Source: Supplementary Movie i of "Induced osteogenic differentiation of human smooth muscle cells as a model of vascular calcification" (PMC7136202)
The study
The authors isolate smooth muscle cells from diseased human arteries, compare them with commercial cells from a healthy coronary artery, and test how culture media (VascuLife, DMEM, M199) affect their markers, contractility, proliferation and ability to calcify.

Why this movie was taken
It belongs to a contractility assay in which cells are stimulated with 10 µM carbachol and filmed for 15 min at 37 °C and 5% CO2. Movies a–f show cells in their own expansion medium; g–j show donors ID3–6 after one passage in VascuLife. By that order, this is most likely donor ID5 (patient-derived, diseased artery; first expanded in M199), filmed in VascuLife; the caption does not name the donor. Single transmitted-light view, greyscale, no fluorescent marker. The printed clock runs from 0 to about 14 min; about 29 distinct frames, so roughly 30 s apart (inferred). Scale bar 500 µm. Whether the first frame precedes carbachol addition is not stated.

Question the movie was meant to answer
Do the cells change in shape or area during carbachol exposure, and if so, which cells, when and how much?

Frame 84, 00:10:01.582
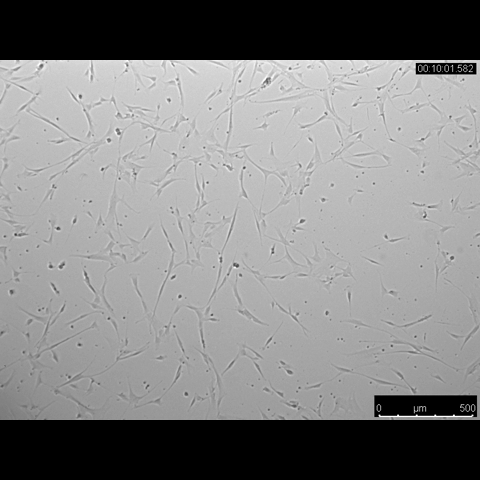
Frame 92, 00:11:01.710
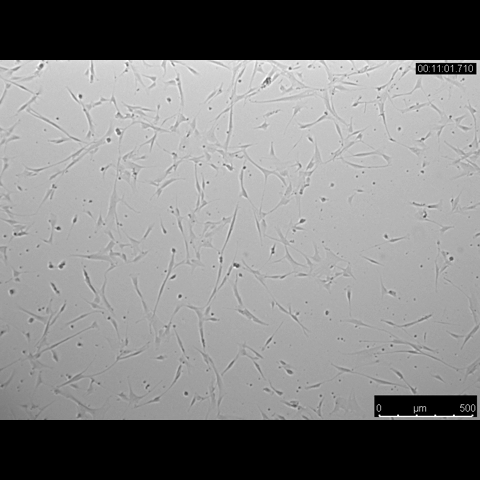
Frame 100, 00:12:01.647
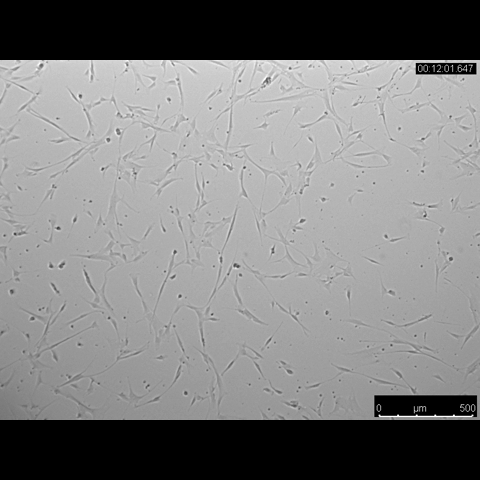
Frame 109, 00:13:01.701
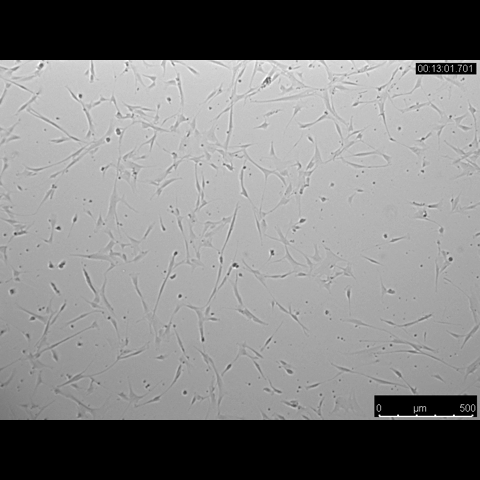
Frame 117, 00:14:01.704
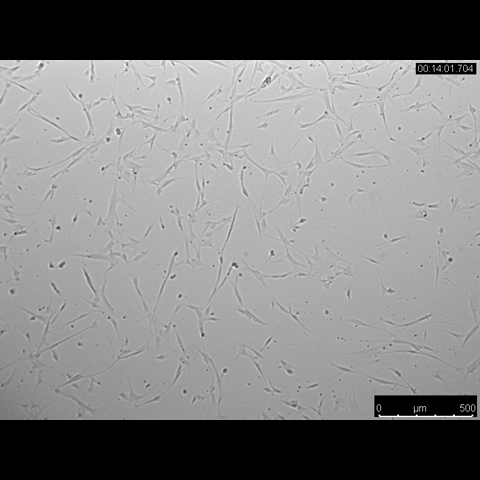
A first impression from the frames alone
Chain snaps and both partners shorten away from the gap, each with a dark knob at the torn end, followed by minutes of creep. Seen: the chain is continuous at 10 min and open by 11 min. Both sides pull back in opposite directions. The upper cell becomes a comet shape, densest at its freed end, and the lower spindle ends in a dark knob that moves about 11, 10 and 3 µm in successive minutes (from the notes). Known: elastic recoil of cut stress fibres is mostly complete within a minute or two. Inference: both cells were under tension across a shared contact, and the later creep needs active contraction or progressive peeling. This is a natural 'laser cut' that reveals load in cells that looked inactive.

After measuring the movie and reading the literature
A muscle-cell chain thins, snaps, and pulls apart
Two muscle-cell bodies joined end to end slowly thin at the neck between them and snap apart between minutes 10 and 11, after which both torn ends draw back; the paper's figure shows the upper piece of this one pair as an example of cell shrinkage.

What cannot be settled comes first. The movie has no force measurement, inhibitor, vehicle control or frames faster than one a minute. Tension, myosin-driven creep and a carbachol cause are therefore inferences.

The break itself is real, in one chain. Two dark cell bodies lie end to end. After registration they are 37 µm apart across a faint neck at 10 min and 89 µm apart, with bare background between, at 11 min; the gap reaches 138 µm at 14 min. The knob on the lower side moves 11.7, 8.9 and 2.6 µm and the upper end 8.1, 4.0 and 12.0 µm, while other features move a median below 1 µm and 90% move under about 3 µm. The knob's last step is noise, and the upper end does not slow down.

The break was heralded. From 2 to 10 min the neck lost about three quarters of its contrast; none of 209 similarly faint points elsewhere did. The lower spindle's shaft stays put, so only its top end retracts. The knob is probably the lower dark body rounded up, though its darkness drifted over the movie.

The simplest account is that a thin link failed under load and the freed ends then pulled back. A second two-sided snap occurs in movie j, 1 of 5 other movies opened. Against a special role for shared contacts, abrupt one-sided collapse is commoner: it is visible in movie i itself at 13-14 min and in movies a, g, h and j, but not e. Whether the neck was a cell-cell contact or a thin part of one cell is unresolved.

The source paper prints the end states. In Fig. 3b, ID5 in VascuLife, one of three outlined cells is this upper strand, redrawn afterwards as a small teardrop; the knob is left out. The text claims increased contractility for these cells. The other two outlined cells show no break and change modestly. So the caution covers one outlined cell, not the donor: its loss of area came mostly with a late rupture, which two time points cannot tell from contraction. Abrupt collapse also occurs in movie a, the healthy donor the paper calls contractile, so collapse may be part of the response.

Contact thinning and separation under tension is known in neural crest cells, and active rounding after loss of adhesion is known. This is an ordinary mechanism in a new cell type, useful mainly as a warning about reading area change as contraction.

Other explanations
1. Loss of grip by each cell on its own, with no load-bearing link (about 20%). For: one-sided abrupt collapse in i, a, g, h and j. Against: both ends go in the same interval after a shared neck thinned.
2. Tear inside one cell rather than at a contact (about 35%, compatible with the main explanation). For: the paper outlines the strand down to the elbow as one cell. Against: taper at the neck at time 0.
3. Death or active rounding of the lower body pulls the neck apart (about 10%). For: the knob gets rounder and darker. Against: no fragments resolvable; the upper side moves too. No viability marker.
4. Drift, focus or frame repeats (<3%). Against: registration and the contrast control.
5. Elastic recoil only (<10%). Against: movement for 3 min, with the upper end moving most in the last minute. Laser-cut fibres were followed for only 80 s, so no published minutes-long comparison was made.

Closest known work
Nearest: PMC5988567 (opened, passages), neural crest pairs: tension builds across the contact, the contact thins and cells separate. Same: thinning, then separation. Differs: migrating crest cells, measured traction and ablation. Left as new: an unprovoked example in human arterial smooth muscle cells, and that a contractility figure used it.
PMC10165398 (opened, passages): partial loss of adhesion drives ROCK-dependent rounding over about 15 min. Same: shape loss over minutes. Differs: HeLa cells, Accutase.
PMC4559901 (opened, passages): recoil of laser-cut stress fibres, followed for 80 s. Differs: single fibres within a cell.
PMC4812326 (opened, passages): stress-fibre pre-tension; background.
PMC13370384 (abstract only, not opened): epithelial contact rupture under external stretch.
Smooth-muscle searches gave no match.

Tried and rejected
Stage drift as the source of creep. Loss of focus as the source of neck thinning (0 of 209 control points). A break with no warning. Shortening of both cells along their whole length. Smoothly decaying creep on both sides (knob only). Uniqueness. Movie-wide claim that ID5's contractility is mechanical failure: narrowed, since only 1 of 3 outlined cells broke. Automatic counting of breaks: not used, because moving debris gives equally strong peaks.

